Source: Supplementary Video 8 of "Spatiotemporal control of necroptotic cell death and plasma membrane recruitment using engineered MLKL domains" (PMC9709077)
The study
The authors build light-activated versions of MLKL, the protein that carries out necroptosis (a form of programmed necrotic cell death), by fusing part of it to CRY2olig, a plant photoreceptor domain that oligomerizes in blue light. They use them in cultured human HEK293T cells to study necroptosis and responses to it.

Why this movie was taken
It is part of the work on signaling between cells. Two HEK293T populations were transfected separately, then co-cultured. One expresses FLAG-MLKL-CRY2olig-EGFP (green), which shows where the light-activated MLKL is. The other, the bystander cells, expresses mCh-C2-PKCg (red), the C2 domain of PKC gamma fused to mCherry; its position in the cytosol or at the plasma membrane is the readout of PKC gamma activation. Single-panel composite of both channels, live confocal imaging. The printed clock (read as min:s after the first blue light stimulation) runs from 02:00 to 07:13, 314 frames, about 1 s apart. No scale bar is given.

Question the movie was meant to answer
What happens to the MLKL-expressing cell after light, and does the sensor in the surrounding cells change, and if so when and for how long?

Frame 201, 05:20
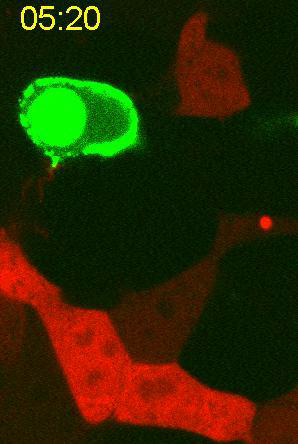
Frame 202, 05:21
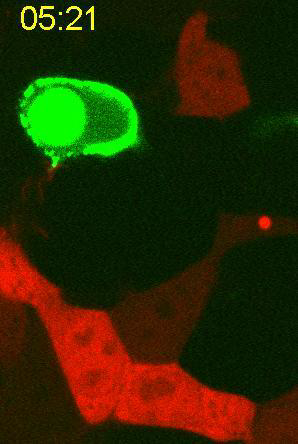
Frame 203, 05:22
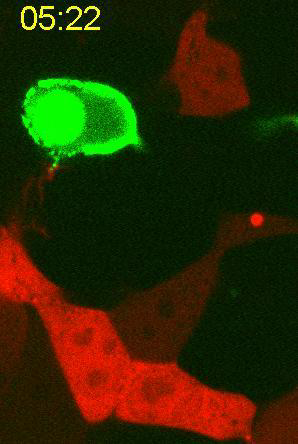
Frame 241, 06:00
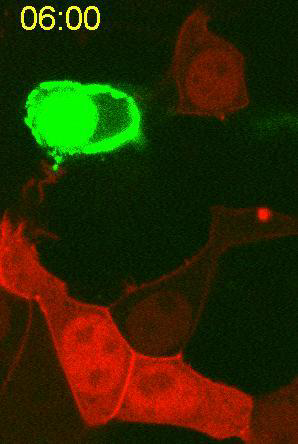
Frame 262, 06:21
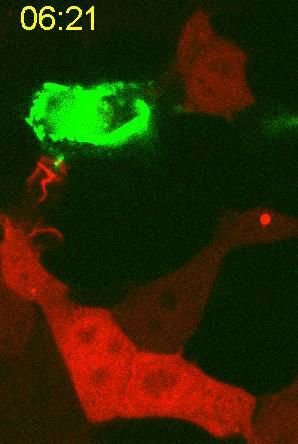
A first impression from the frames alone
Bystanders respond nearly together only about two seconds after the first sign of failure, so signal release may start before visible rupture. Seen: the MLKL cell's nucleus starts to swell at 05:57. C2 moves to the membrane of near, far and isolated bystanders at 05:59-06:00. The visible cortex gap opens only at 06:02-06:04. Known: a diffusible purinergic signal needs release, diffusion, receptor signalling, calcium release and C2 binding, which usually takes seconds. Inference: small leaks or channel-mediated release probably began before the cortex tore, perhaps before the nucleus swelled. Near-synchrony across different distances fits a large, sudden, above-threshold release better than slow cell-to-cell relay. There is one event, about 1 s sampling and no scale bar.

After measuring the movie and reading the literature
Neighbours react as the dying cell's contents escape
In one light-killed cell, swelling and probable protein leakage were detected up to a few seconds before the tear in its outline could be seen, and neighbouring cells reacted in that interval, roughly nearest first, as expected if ATP spread from an already broken membrane.

The missing tests come first. Video 8 has no ATP sensor, impermeant dye or blocker, so the release of the signal is not seen; it holds one dying cell, sampled once a second.

What is seen: in that cell nothing abrupt happens through frame 237. At 238 (05:57) the nucleus jumps outward and the cytosolic EGFP fusion falls by 24%. At 239 faint green appears outside, right and below but not left or above. The bright cortex opens in the imaged plane from 242. Between these, 5 of 5 bystanders that could be timed lose cytosolic C2, at 239, 240 or 241. So the first reader was right that the neighbours answer before the visible gap, but the response is staggered over about two seconds.

The stagger looks distance-ordered, but Video 8 alone cannot carry that: with image row controlled the correlation drops to 0.38, and the first responder has a thin process reaching toward the dying cell. Video 7 is stronger. There 49 responding units with a calcium sensor follow distance with rho 0.84, or 0.70 with row controlled, and the best-fitting source lies near the MLKL cell. Signal outside its cortex and the first bystander patch appear in the same frame, 94; most nearby units follow at 95 and the gap shows at about 95-96. A sharp cytosol drop did not repeat.

My reading, inferred at about 75%, is that the membrane was already breached by 238-239, and ATP spread from it. The paper's apyrase test supports ATP in non-attached cells, and a simple diffusion estimate with assumed inputs leaves enough time without an earlier leak. A hidden leak of a second or two is not excluded. In Video 7 two touching cells fired up to 26 s before rupture, but other cells also fired spontaneously. The halo is weak, was not significant against a wider null, and could include out-of-focus blebbing.

The paper reports breach, then response within seconds, in Fig. 4 and Fig. S2. I did not find swelling before the gap or distance order there. Graded, apyrase-sensitive Ca2+ responses to damage are known in wounded epithelium, and diffusing ATP waves in astrocytes. What remains new is a per-second order in one cell and distance order in two movies: a new case of a known kind. An ATP sensor with an impermeant dye at 10-20 frames per second would decide when release begins.

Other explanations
1. Small-leak or channel ATP release before the nucleus swells (about 15%). For: in Video 7 the 2 cells touching the MLKL cell fired Ca2+ transients at frames 68-92, up to about 26 s before rupture. Against: 0 of 5 timed cells in Video 8 change before 239; cells away from the MLKL cell in Video 7 also fired spontaneously. Not excluded, as 1-2 s of hidden leak would look the same.
2. Contact or gap-junction signalling in attached cells, in addition to ATP. In Video 8 the first responder A has a faint process reaching toward the MLKL cell, and C has filaments at it, so A's lead may reflect attachment rather than distance. Attached cells were apyrase-insensitive in the paper. B shows no visible attachment and still responded at 240. As sole route, about 5%.
3. Water influx and out-of-focus blebbing explain the MLKL-cell signs, with membrane rupture only slightly later. Influx surely contributes; it would not explain bystander responses at 239-241 without some release.
4. Focus, light or medium artefact (under 3%): nuclear C2 flat, no shift at onset, distance order in Video 7.

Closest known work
Nearest: PMC9709077 (source; passages, figures and supplement opened): same experiment, breach then bystander Ca2+/C2 within seconds, ATP-dependent in non-attached cells. Left as new: only the per-second order (swelling, first response, visible gap) in 1 cell and the distance order in 2 movies.
PMC4686426 (passages opened): wounded MCF-10A cells, Ca2+ response falls with distance and is apyrase-sensitive; a 300 um wound, not one necroptotic cell.
PMC5640625 (passages opened): astrocyte Ca2+ waves, 22.6 and 9.3 um/s, distal part by ATP; mechanical stimulus.
PMC6203740 (passages opened): necroptotic HMGB1 release in burst or sustained mode, minutes scale, no bystander sensor.
PMC6294780 (passages opened): pyroptosis, swelling precedes rupture; different pore, minutes scale.
PMC2857883 (abstract only): ATP from injured epithelial cells drives Ca2+ waves.

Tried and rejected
Row-scan lag correction, dropped because the microscope is a spinning disc. Halo null over frames 112-236, inflated by cell movement (sd 3.7, max 3.49), so in that test the halo was not significant; replaced by the quiet window of a check. Pixel-wise arrival regression in Video 7 gave a larger row than distance term (2.76 s per field height against 0.0039 s/px); per-unit analysis with row controlled then favoured distance (0.70 against -0.28). Red filaments of C brightening before rupture: confounded by movement. Nuclear width in Video 7: too noisy; area rises only slightly at 94-95. A single wave speed: not adopted. An earlier statement that A is separated from the MLKL cell: withdrawn after a check. Three of eight searches (26, 33, 37) gave no closer bystander-timing result.

